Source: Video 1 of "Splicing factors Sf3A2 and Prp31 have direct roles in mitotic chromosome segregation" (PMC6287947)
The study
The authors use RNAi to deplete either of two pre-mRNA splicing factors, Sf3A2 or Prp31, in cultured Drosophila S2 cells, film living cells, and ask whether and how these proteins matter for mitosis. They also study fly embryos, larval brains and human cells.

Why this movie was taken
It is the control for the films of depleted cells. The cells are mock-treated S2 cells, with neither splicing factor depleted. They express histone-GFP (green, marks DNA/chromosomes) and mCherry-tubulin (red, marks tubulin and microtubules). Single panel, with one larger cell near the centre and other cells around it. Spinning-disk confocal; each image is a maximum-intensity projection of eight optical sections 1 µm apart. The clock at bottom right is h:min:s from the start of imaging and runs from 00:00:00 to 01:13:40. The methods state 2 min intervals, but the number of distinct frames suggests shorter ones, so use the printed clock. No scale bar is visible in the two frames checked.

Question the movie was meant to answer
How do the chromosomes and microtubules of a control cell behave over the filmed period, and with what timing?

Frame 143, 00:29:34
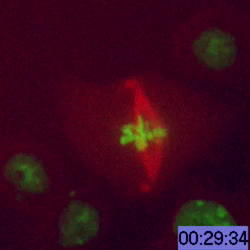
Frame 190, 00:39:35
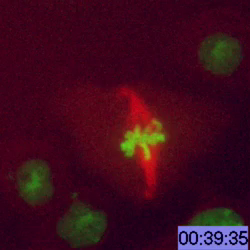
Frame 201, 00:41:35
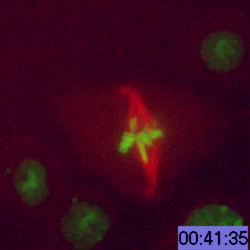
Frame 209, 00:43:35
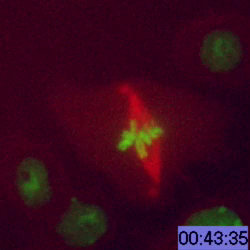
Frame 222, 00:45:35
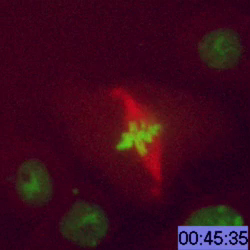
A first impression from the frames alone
One centrosome appears to lead and the other to lag as the spindle turns, and pole A's hook precedes the rotation. Seen: from about 23:34 to 29:34, well before the main turn (about 45:35 to 53:35), pole A's focus bends sideways off its fibre tip. This is the direction in which that pole later swings, toward a tapered corner of the cytoplasm. During the turn, pole B's focus trails behind its bundle tip, opposite to its direction of travel. Known: cortical dynein acting with Mud/Pins can orient spindles through astral microtubules. Inference: one cortical site near the tapered corner may pull pole A, while pole B is dragged passively through the stiff fibre bundle. Alternatively, a spindle long relative to the cell's short dimension may press pole A against the cortex, so that it slides toward the corner. My earlier notes treated the turning as two similar pulls. The opposite sense of the two hooks argues for a one-sided drive.

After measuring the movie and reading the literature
Bowed spindle turns toward cell's long axis
In the one control fly cell filmed here, both ends of the division spindle bend toward the same side by about the same amount and keep that bow while the spindle turns toward the cell's long axis, so the two bends do not by themselves show that one end pulls and the other is dragged.

First, the limits. This is one control cell. The tests that would settle the cause (more control cells, a membrane marker, 3D stacks, aster ablation or dynein/Mud depletion) cannot be run here. My test of confinement came out weaker than I expected.

The first reader saw pole A's tubulin focus hook in the direction the spindle later turns and pole B's focus trail, and proposed that A is pulled and B dragged. I located both foci in each distinct image and measured how far they lie from the bundle's main axis. Pole A's focus moved off-axis by 19:34-21:34, well before the main turn at 43:35-57:35, though a slow turn of about 7 degrees accompanied the hook. That part is confirmed.

Pole B changes the picture. By 23:34 it too was off-axis, on the same lateral side, 20 min before the main turn. Over the next 20 images the offsets averaged 8.5 and 8.7 px, about 1.1 µm, on the same side in 20 of 20 images under every setting tried. The spindle is a C-shaped bow. In any turn, one end of such a bow points forward and the other back, so 'opposite hooks' cannot reveal a one-sided pull. Offset size did not predict the next step of rotation either.

Yet part of the reader's idea survives. With drift removed, A moved 28.1 px and B 12.8 px in the first three steps of the turn. B then moved more, 23.7 to 8.6 px, and the totals were equal. So A led the start, then B followed.

The turn brought the spindle from about 60 to 14 degrees off the cell's long axis, and the space along it grew from 127 to 156 px. I favour, at about 50%, a loosely coupled spindle bowing in a narrow cell and turning to the long axis. The alignment is seen; confinement as cause is not. The spindle was 105 px in a 127 px chord before the turn, so blocking by the walls is not shown, and the bow persisted when room increased.

Figure 2 prints this cell, with hooks and turn visible; the passages I found do not discuss them. The three other S2 films are of depleted cells and give 0 of 3 clean repeats. The nearest known result is steric turning toward the long axis in fly epithelium (PMC11165716); a gap between centrosome and Patronin-marked bundles is described in S2 cells (PMC6469034). What remains new is small: equal, same-side offsets that co-rotate, in one cell.

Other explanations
1. One-sided cortical pull on A, B dragged (about 28%).
For: A's offset began one or two images before B's; A moved 28.1 vs 12.8 px in the first three steps of the turn, drift-corrected, close to the 2:1 expected for a free rod pulled at one end (inference, ignoring walls).
Against: B then moved 23.7 vs 8.6 px and totals were equal; offsets are equal at the two poles and B's predates the turn by 20 min; offset size does not predict the next step. No cortical marker.

2. Pulls at both poles, possibly sequential, A first then B (about 12%).
For: the reversal in which pole moves more; before the turn both foci lie toward the bulk of the cell.
Against: the bow stays fixed in the spindle's frame as it turns.

3. Intrinsically bent fibre bundle, independent of forces on the asters (about 8%).
For: the bow persists and co-rotates.
Against: the spindle was nearly straight at 17:34.

4. Projection or tilt artefact (about 2%).
For: eight slices, maximum projection.
Against: constant length, both poles alike over about 40 min.

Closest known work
Nearest: PMC11165716 (opened). In Drosophila embryonic epithelium, spindles longer than the cell's short axis are sterically hindered and lie toward the long axis. Same: long spindle, narrow cell, turn to the long axis. Differs: tissue and many cells; here the spindle was not longer than the chord it lay on; no hooked centrosomes in the passages read.
PMC6469034 (opened): in S2 cells centrosomes are separated in prometaphase, metaphase and early anaphase from Patronin-positive bundles by an area stained only for tubulin; Asp loss gives detached centrosomes. Same: gap. Differs: stained cells, no rotation in the passages read.
PMC10047693 (opened): review of Asp in centrosome-spindle coupling and orientation; loss of function.
PMC6003134 (opened): S2 ultrastructure; passages read do not address hooks.
PMC3375304 and PMC3983083: abstracts only, confined asters and astral pivoting.
Left as new: same-side, equal centrosome offsets that co-rotate with the spindle, in one cell. My searches gave no paper on hook direction predicting rotation; coverage is limited to openly licensed titles and abstracts.

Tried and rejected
Opposite hooks as evidence of one-sided drive: rejected, both offsets lie on one lateral side and are equal. Offset size as predictor of rotation: no correlation. Strict steric blocking: not shown by the chord test. Large tilt change: not favoured, length constant. Video 2 as replicate: unreliable tracking, one detached pole. Chromosome-plate angle: too noisy for independent use.

